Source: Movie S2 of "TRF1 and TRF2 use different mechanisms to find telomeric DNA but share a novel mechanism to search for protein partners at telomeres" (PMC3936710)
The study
The authors attach fluorescent quantum dots (QDs) to purified human TRF1 and TRF2, and film single labelled proteins on DNA 'tightropes' stretched between poly-L-lysine-coated silica beads in a flow cell, on DNA with or without telomeric TTAGGG repeats.

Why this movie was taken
It is part of the basic description of TRF2 on nontelomeric DNA. His-tagged full-length TRF2 carries a red QD (655 nm) and is placed on λ DNA at 75 mM ionic strength. Red reports the QD, not the DNA; data were analysed from unstained DNA, so the DNA is probably not visible. Oblique-angle fluorescence, no buffer flow during filming, camera at 20 frames per second; the movie runs in real time, about 36 s. Single panel; the green bar is the scale bar, 1 µm. No cells are present. The direction of the DNA in the frame is not stated.

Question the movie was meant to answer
How does a single labelled TRF2 behave over time on DNA without telomeric repeats: does its position change, and does it stay bound?

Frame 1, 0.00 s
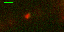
TRF2 is a telomere protein of the shelterin complex. It works as a homodimer, joined through its TRFH domains, and each subunit carries a Myb domain that recognises TTAGGG repeats. Its basic N-terminal region can also hold DNA with little regard to sequence [PMC3079743, PMC10838314]. In a cell, telomeric repeats are a tiny fraction of the DNA, so TRF2 must meet mostly nontelomeric sequence before it reaches its target. A weak, mainly electrostatic grip could let it slide and scan, whereas a tight grip would trap it and a very brief one would make it hop off.

λ DNA, with no telomeric tracts, isolates that nonspecific interaction. Stretched between beads and lifted off the surface, with no flow, it leaves thermal motion as the likely driver of any displacement, and 75 mM salt only partly screens the attraction.

At the start, one QD-tagged TRF2 (presumably a dimer) is probably already on the DNA, since its label forms a compact spot in focus. The spot's width of about 0.45 µm at half height is set by optical blur and says nothing about the protein's size. The DNA is unseen, so binding is inferred, and a single frame cannot tell a sliding protein from a stationary one. Sustained movement along one line would support sliding.

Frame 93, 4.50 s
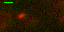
TRF2 moves back and forth along one line while apparently staying bound, which is what thermally driven sliding on nontelomeric DNA predicts. Its QD ends about 0.7 µm from where it began, but not in one run: it lingers near its start until about 1.8 s, jumps roughly 0.25 µm, pauses, reaches about 0.65 µm by 2.5 s, swings back some 0.4 µm by 3.8 s, then advances nearly 0.5 µm again. Sideways scatter is only about 0.04 µm, so the unseen DNA probably runs along this line. If the DNA is stretched close to its full length, the net shift is roughly 2 kb of sequence.

These reversals need no energy source and speak against drift or flow. A glow at the field's edge also stays in place, so the stage is not moving.

The label dims from about 1.3 to 1.7 s and near 1.9 s, and no spot is visible at 3.23 and 3.33 s. By 3.42 s it is bright again within about 0.02 µm of its 3.13 s position. Blinking is therefore much likelier than TRF2 leaving and another arriving. Short hops along the DNA would be unresolved.

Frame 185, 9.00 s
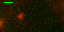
TRF2 alternates between fast slides and a near standstill on the nontelomeric DNA, apparently without letting go. Its QD jumps about 0.6 µm within 0.2 s, comes back, then stays at one place from 4.9 to 6.1 s with a spread of only about 0.03 µm. It makes a 0.3 µm excursion, returns to within about 0.01 µm of the same place, and stays there until 7.4 s. TRF2 then slides 0.6 µm one way, reverses twice, and ends about 0.1 µm from where it began, with sideways scatter near 0.04 µm, as expected if one DNA strand confines it.

Movement both ways without ATP or flow fits a thermal random walk over weak backbone contacts. The standstill is harder to explain by chance, because typical steps at other times are about 0.13 µm per 0.1 s and TRF2 comes back to the same spot. A better-fitting sequence probably holds it for a second or so, perhaps through a Myb domain.

The label dims near 5.3 s and is dark at 7.14 s, recovering each time at the same place. This favours blinking over rebinding. The reversals, and an edge glow that keeps its place, argue against stage drift.

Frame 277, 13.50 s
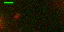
TRF2 keeps diffusing both ways along nontelomeric DNA, then comes to rest without visibly leaving it. Its QD travels roughly 0.8 µm by about 9.9 s, returns to near its 9 s position by about 11.3 s, backs up about 0.5 µm with several reversals, and nearly stops from 12.5 s. Sideways scatter is about 0.05 µm, so one strand still appears to confine it.

Until 12.5 s the steps give a one-dimensional diffusion coefficient near 0.1 µm²/s. That speed implies low energy barriers between neighbouring sites, probably because electrostatic contacts are readily exchanged. After 12.5 s TRF2 stays within about 0.07 µm for a second, and this is a place where it had already lingered near 9.4 and 11.7 s. Free diffusion at that rate would seldom produce this, so TRF2 is probably held there briefly by a better-fitting sequence.

The label is about half as bright here as it was 0.8 µm further back, yet equally compact, so uneven illumination along the DNA is likelier than release or defocus. It also nearly vanishes around 9.9–10.1 s and at 10.86 s before recovering on the line, probably by blinking. Diffuse patches elsewhere are probably unbound QDs out of focus.

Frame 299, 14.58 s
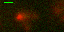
TRF2 stays at its resting place on the nontelomeric DNA until about 13.7 s, then loosens into small movements. The pause that began near 12.5 s has thus lasted a little over a second, with the QD shifting only a few hundredths of a micrometre. After that TRF2 moves back and forth over about 0.2 µm, returning to the resting place near 14.3 s. At 13.79 s its label looks broad and about 0.3 µm displaced while diffuse light lies nearby, so I do not count that as a clean step.

A pause of this kind would fit one or both Myb domains or the basic N-terminus briefly holding a better-fitting sequence, and the return supports a sequence-linked place. One pause cannot prove it.

At 14.58 s the signal is abruptly brighter and broader, with its centre shifted and haze on one side. The likeliest cause is a second QD passing close by, since similar diffuse patches come and go throughout the interval, so the shift should not be counted as a clean sliding step. A second tagged TRF2 landing on the DNA is possible, but it would have to persist; recovery from blinking alone would not explain the lopsided haze.

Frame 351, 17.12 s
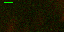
TRF2 settles once more at its earlier resting place, then slides away along the nontelomeric DNA before its label goes dark. By 14.77 s the signal is compact again, so the brightening did not persist, favouring a passing QD over a second TRF2 that landed and stayed. The QD stays within about 0.03 µm from 15.07 to 15.36 s, where it had paused near 13 s, then covers about 0.6 µm in 0.2 s. It lingers, reaches about 0.9 µm from the resting place by 16.73 s, and falls back some 0.3 µm by 17.02 s, with only about 0.03 µm of sideways scatter.

Averaged over the interval, these steps give about 0.12 µm²/s, but the average hides a stop followed by a burst. Repeated returns to one place make a better-fitting sequence likelier than chance alone.

The label is already dim at 17.02 s, and at 17.12 s no spot remains anywhere along the path, as in the earlier dark frames near 3.3 and 7.1 s. QD blinking is the likeliest cause, because TRF2 reappeared in place after those, but a dark frame cannot exclude release. Reappearance on the same line, near its last position, would favour blinking.

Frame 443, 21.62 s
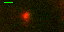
The tagged TRF2 most likely stayed on the nontelomeric DNA through the dark spell. A faint compact spot is back on the line at 17.32 s, within about 0.1 µm of its last position, and is bright by 17.51 s. So brief a gap and so close a return favour QD blinking over release followed by a new arrival, although replacement by another tagged TRF2 cannot be excluded.

TRF2 then slides about 0.8 µm one way by 18.2 s, nearly 0.4 µm of it in a single 0.1 s step. It spends 18.2 to 19.7 s moving within about 0.3 µm, including its earlier resting place, then reverses and covers roughly 1.0 µm by 21.62 s, pausing for about 0.3 s near the place where it stood still between 4.9 and 7.4 s. Sideways scatter stays near 0.04 µm. These steps give a diffusion coefficient of about 0.08 µm²/s.

The label dims briefly several times without disappearing. At 21.62 s it is much brighter and broader, with haze to one side, as at 14.58 s. A passing QD is again plausible, and the centre hardly moves, so TRF2's position remains reliable.

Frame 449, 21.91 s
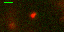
TRF2 makes a fast one-way excursion along the nontelomeric DNA, apparently without letting go. Its QD shifts less than 0.1 µm at first, covers nearly 0.6 µm within about 0.1 s, and adds another 0.2 µm by 21.91 s, with less than 0.1 µm of sideways change. The last two frames look so alike that they may be one exposure, so whether TRF2 has stopped cannot be judged.

The large step is more than four times the typical step of about 0.13 µm in 0.1 s and the largest so far, too big to be an ordinary draw from a single random walk at the rate seen before. TRF2's grip probably loosens at times, perhaps through short hops with fewer Myb or N-terminal contacts; one run cannot decide.

The label is compact by 21.72 s, close to the bright centre at 21.62 s, so the brightening was transient, probably a passing QD. A diffuse patch appearing well off the line near 21.9 s is probably another out-of-focus QD.

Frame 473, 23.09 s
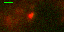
TRF2 stays bound to the nontelomeric DNA and falls back to shorter, two-way sliding after its fast excursion, so whatever allowed that burst did not last. Its QD goes on about 0.1 µm by 22.0 s, swings back nearly 0.3 µm by 22.2 s, regains most of that by 22.4 s, and drifts roughly 0.35 µm back by 23.09 s, with sideways scatter of about 0.02 µm.

These steps give a diffusion coefficient near 0.05 µm²/s, somewhat below the movie so far but not the standstill seen near 5 and 13 s. TRF2 might alternate between tighter and looser grips, for example with more or fewer Myb or N-terminal contacts, but about a dozen steps cannot separate this from chance.

The label dims once, at 22.2 s, and is otherwise bright and compact, whereas the diffuse patches nearby change from one moment to the next. A free QD should diffuse micrometres within 0.2 s, so this contrast strengthens the case that TRF2 is held by the DNA, although very short hops would still be hidden.

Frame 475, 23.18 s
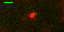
TRF2 stays on the nontelomeric DNA and takes one more small step, with its QD moving about 0.15 µm, mostly along the established line, in 0.09 s. Its position is known to about 0.03 µm, so this is real movement. It is an ordinary step for this molecule, corresponding to roughly 0.1 µm²/s, and it cautions against reading the preceding slower spell as a distinct, tighter-bound state.

The larger change is in solution: the diffuse haze to one side of TRF2 disappears almost entirely, while the label on TRF2 stays bright. A general drop in illumination is therefore unlikely, and out-of-focus free QDs or QD-tagged protein probably diffused away, as they can within 0.1 s. TRF2's persistence through this turnover again supports DNA binding. The label's oblique elongation, seen in both frames, does not match its direction of travel, so motion blur alone is a poor explanation.

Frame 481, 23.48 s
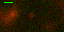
TRF2 probably stays on the nontelomeric DNA and moves little while its label suddenly loses most of its light. Its QD shifts by 0.05 to 0.2 µm back and forth, ordinary small sliding steps, and is still bright at 23.38 s. By 23.43 s only a faint but compact remnant is left, within about 0.1 µm of its earlier position at 23.18 s. Defocus should have spread the light, so QD blinking partway through an exposure is likelier. Release mid-exposure could leave the same remnant, and the last two frames look nearly identical, so they may count as only one observation. A return on the same line would favour blinking.

The large patch appearing about 2 µm away is probably not TRF2 escaping, because a similar patch was already entering the field while TRF2 was bright. If both are one QD, it moved roughly 1.3 µm in 0.05 to 0.1 s, or about 5 to 10 µm²/s, plausible for free diffusion and 50-fold or more faster than TRF2 on DNA.

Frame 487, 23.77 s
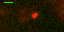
TRF2 most likely stayed on the nontelomeric DNA while its QD went dark and recovered, the outcome I said would favour blinking. No spot is detectable at 23.58 s, but by 23.62 s a dim, compact spot is back about 0.35 µm along the established line, with less than 0.1 µm of sideways shift, and it is fully bright at 23.77 s in almost the same place. QD emission switching on partway through an exposure would explain the dim first reappearance. A protein free in solution for 0.1 s would probably have wandered a micrometre or more, though a short hop or a new TRF2 arriving cannot be excluded.

The move is about twice what my 0.1 µm²/s estimate predicts for 0.15 s, so it could be a chance run of sliding or include an unseen hop. The large patch fades almost completely within 0.1 s, as expected for an unbound QD leaving focus, which supports the view that it was not TRF2.

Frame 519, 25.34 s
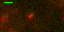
TRF2 stays on the nontelomeric DNA and returns to slower, two-way sliding. Its QD moves back and forth within about 0.2 µm until about 24.8 s, then retreats roughly 0.4 µm by 25.34 s, about half of it in one 0.1 s step, with sideways scatter near 0.03 µm. These steps give about 0.04 µm²/s, close to the spell before 23.09 s and about half the rate of the earlier part of the movie. The recurrence is compatible with a tighter-grip state, but small steps merging into a longer run are also what plain diffusion produces, so I would not infer a switch.

The label flickers, dimming near 24.8, 25.0 and 25.3 s and recovering in between, while TRF2 remains trackable and keeps moving. Because the spot stays compact, defocus is unlikely; the QD is probably blinking within exposures. The dim spot keeps its oblique elongation, so this shape is probably optical rather than two tagged proteins side by side.

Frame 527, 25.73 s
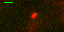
TRF2 slides one way along the nontelomeric DNA while apparently staying bound. Its label brightens moderately between 25.34 and 25.39 s with almost no change in position, one more of the brief flickers seen just before, so this is probably QD photophysics rather than a change in how TRF2 holds DNA. Recovery in place also argues against replacement by another tagged TRF2.

TRF2 then takes three steps of about 0.1 to 0.17 µm in the same direction, a net shift of about 0.4 µm by 25.73 s, with sideways scatter of only about 0.03 µm. These steps give roughly 0.07 to 0.1 µm²/s, about twice the preceding spell and close to my first estimate. Three matching steps remain unremarkable for thermal diffusion, and so few cannot separate one grip from several; the best evidence for changing grip is still the standstills near 5 and 13 s.

Diffuse patches, probably unbound QDs, come and go nearby while TRF2 remains compact.

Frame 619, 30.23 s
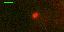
TRF2 stays bound to the nontelomeric DNA and keeps moving, but within only about 0.5 µm, ending about 0.1 µm from where it began 4.5 s earlier. Its QD moves back about 0.25 µm by 26.4 s, returns in one quick step near 27.1 s, lingers there for a second, drops back at 28.2 s, and works its way forward again by 29.4 s, with sideways scatter of about 0.03 µm.

Step by step TRF2 diffuses at about 0.05 µm²/s, so it is not immobilised. Over seconds, however, it goes nowhere: free diffusion even at that rate would typically cover more than 1 µm of DNA. It is therefore probably shuttling among several weakly favourable places within some 1.5 kb, or between obstacles that are not visible; chance is not excluded. Other proteins on DNA tightropes also show such constrained back-and-forth motion, for example UV-DDB over 500–1,000 bp [PMC8602339].

The label nearly vanishes at 28.66 s and is dark at 29.84 s, and each time is bright again within about 0.2 µm, so blinking is likelier than release. If so, TRF2 has now remained bound for at least 30 s while staying mobile.

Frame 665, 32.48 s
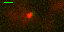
TRF2 breaks out of the short stretch it had been shuttling over, apparently without letting go of the nontelomeric DNA. Its QD stays within about 0.07 µm until 30.91 s, shifts roughly 0.3 µm one way, swings back nearly 0.3 µm by 31.7 s, then moves more than 0.6 µm in the first direction between 31.99 and 32.48 s, with sideways scatter of about 0.03 µm. These steps average about 0.05 µm²/s, much as before; what is new is that the final steps add up in one direction, carrying TRF2 about 0.2 µm beyond the range it had kept since 25.7 s. If better-fitting sequences had been holding it back, the trap is shallow, and chance still fits.

At 32.09 s a ring-like halo appears on one side of the label and is gone by 32.18 s. Rings are typical of an out-of-focus emitter, so this strengthens the passing-QD explanation for the earlier lopsided brightenings. The overlap blurs TRF2's position there slightly, not enough to account for the final move. The label also dims at 31.6 and 32.38 s and recovers on the line, as expected for blinking.

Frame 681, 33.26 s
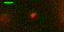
TRF2 works its way back along the nontelomeric DNA in modest steps, recovering more than half of the ground it covered before 32.48 s. Its QD moves about 0.3 µm one way by 32.87 s, backs up roughly 0.14 µm by 33.07 s, and goes forward about 0.22 µm by 33.26 s, with a net shift near 0.4 µm and only about 0.02 µm of sideways scatter. Individual steps are about 0.1 µm per 0.1 s, giving roughly 0.04 µm²/s, so TRF2's mobility has not clearly risen above that of the preceding seconds; the distance comes from steps that happen to add up. The reversal within 0.2 s again fits thermal diffusion over weak, readily exchanged contacts better than directed movement.

The label almost disappears at 32.77 s and is fully bright in the next sampled frame about 0.1 µm along the line, so QD blinking is likelier than release. The surrounding haze has faded by 32.62 s while TRF2 persists, as expected if unbound QDs come and go around a DNA-held protein.

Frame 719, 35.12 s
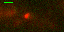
TRF2 continues its two-way sliding on the nontelomeric DNA, now over longer distances, and still has not visibly let go. Its QD edges forward about 0.1 µm, falls back nearly 0.4 µm by 33.90 s, regains that ground by 34.4 s, then retreats almost 0.8 µm by 35.02 s, with about 0.02 µm of sideways scatter. Successive 0.1 s steps give about 0.08 µm²/s, and the long same-direction runs raise the estimate to about 0.15 µm²/s over longer intervals. This ends some 13 s spent within about 0.7 µm of DNA. A grip or local landscape that varies over seconds, perhaps with sequence or with how many Myb or N-terminal contacts are engaged, would explain the contrast, but one molecule cannot prove it.

The label dims strongly at 33.90 s yet stays compact, and is bright again by 34.04 s less than 0.2 µm along the line, so blinking remains likelier than release. If so, TRF2 has stayed bound for at least 35 s. The movie sets only a lower limit on its residence time.

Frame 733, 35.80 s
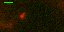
TRF2 keeps sliding freely along the nontelomeric DNA and is still bound as the movie nears its end. Its QD shifts about 0.15 µm, recovers that, and lingers until 35.6 s. It then moves about 0.17 µm and 0.3 µm in the original direction by 35.80 s, with sideways scatter below 0.05 µm. These steps give about 0.12 µm²/s, so the longer-range sliding since about 33.3 s persists.

Together with the retreat before 35.12 s, TRF2 has travelled roughly 1.3 µm one way in 1.3 s, a little more than twice the typical diffusive distance. The partial return and pause, and the earlier reversals, still favour a chance run over drift, though brief hops could contribute.

If the dark spells were blinking, this TRF2 has held nontelomeric DNA for almost 36 s while moving both ways. Such loose, long-lived binding would let it scan kilobases of DNA in search of telomeric repeats, which this movie does not test.

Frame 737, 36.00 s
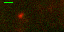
TRF2 is still on the nontelomeric DNA when the movie ends, making small moves. Its QD barely shifts at first (about 0.03 µm, within localisation error), then moves about 0.16 µm by 35.95 s, continuing the direction of the run that began near 34.5 s, with sideways scatter under 0.1 µm. These steps are compatible with a mobility near 0.1 µm²/s but are too few to test it. The last two frames look nearly identical, background included, so the apparent stop at 36.00 s may be one exposure shown twice.

The label is somewhat dimmer than at 35.80 s but has not gone dark; it was equally dim whenever TRF2 was on this part of the DNA, so uneven illumination is a likely cause. The diffuse patch nearby disappears within 0.1 s, again separating held TRF2 from probably unbound QDs.

Since no release is seen, about 36 s is a lower limit on TRF2's residence, if the dark spells were blinking. This one molecule supports long-lived, mobile binding; whether telomeric repeats slow it needs other DNA.

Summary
TRF2 apparently binds nontelomeric λ DNA through loose, probably electrostatic contacts that let thermal motion carry it both ways without releasing it. No ATP or flow is needed. Its QD moves along one line throughout, over about 2.5 µm, with only about 0.04 µm of sideways scatter, as expected if one unseen DNA strand confines it.

TRF2 reverses direction repeatedly from the first seconds. Its mobility averages about 0.08 µm²/s, but the motion is uneven. It almost stops at 4.9–6.1 s, returns to the same place at 6.6–7.4 s, and stops elsewhere at 12.5–13.6 s, revisiting that place near 15.2 s. It jumps nearly 0.6 µm in 0.1 s after 21.62 s, then keeps moving within about 0.7 µm until 34.9 s before a run of about 1.4 µm. It ends about 1.6 µm from its 30.23 s position.

The label goes dark or nearly so several times, clearly near 3.3, 7.1, 17.1–17.3, 23.6 and 29.8 s, and returns on the same line within 0.1–0.3 s, so blinking is likelier than release. It is also brighter toward one end of the path, probably from uneven illumination. Faint patches that appear and vanish elsewhere are probably unbound QDs. TRF2 is still present at 36.00 s.

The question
TRF2 changes position repeatedly in both directions along nontelomeric DNA and probably stays bound for the whole 36 s. The movie answers the first part clearly: all positions lie along one line, the many reversals argue against steady drift, and an emitter at the field's edge keeps its place until about 31 s. It answers the second part only partly. The dark frames could hide release and replacement, although return within about 0.02 µm near 3.4 and 7.2 s favours blinking. The DNA is unseen, very short hops are unresolved, and no release is recorded, so residence has only a lower limit. The file's length fits the 36 s TRF2 movie and not the 34 s TRF1 movie, but one molecule cannot represent the population.

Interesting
TRF2 seems not to diffuse at one rate. Its standstills, its 0.57 µm step and its 13 s within 0.7 µm are all rare in simulated single-rate diffusion with the same average, and it returns to two resting places. Better-fitting sequences or changing DNA contacts could explain this; TRF2 is reported to have several binding modes, also on nontelomeric DNA [PMC10838314]. Confidence is moderate that the motion is uneven, low for the cause, because these features were picked out afterwards. Many long tracks mapped to known sequence would test it.

TRF2 may not always follow the DNA helix. For a protein that rotates around DNA carrying a bulky QD, drag should limit diffusion to very roughly 0.02 µm²/s (0.01–0.04 for plausible QD sizes), yet the average is several-fold higher. Hopping or uncoupled sliding is possible. Confidence is low, because QD size and placement matter. Faster imaging, smaller labels and varied salt would help, since hopping should increase with salt.

TRF2's grip is long-lived despite being loose, perhaps because its two basic N-termini and Myb domains let go at different times; the N-termini are thought to supply most of the nonspecific binding [PMC10838314]. Confidence is moderate for persistence, low for mechanism. Domain deletions, dimerisation mutants and two-label tracking would test it.

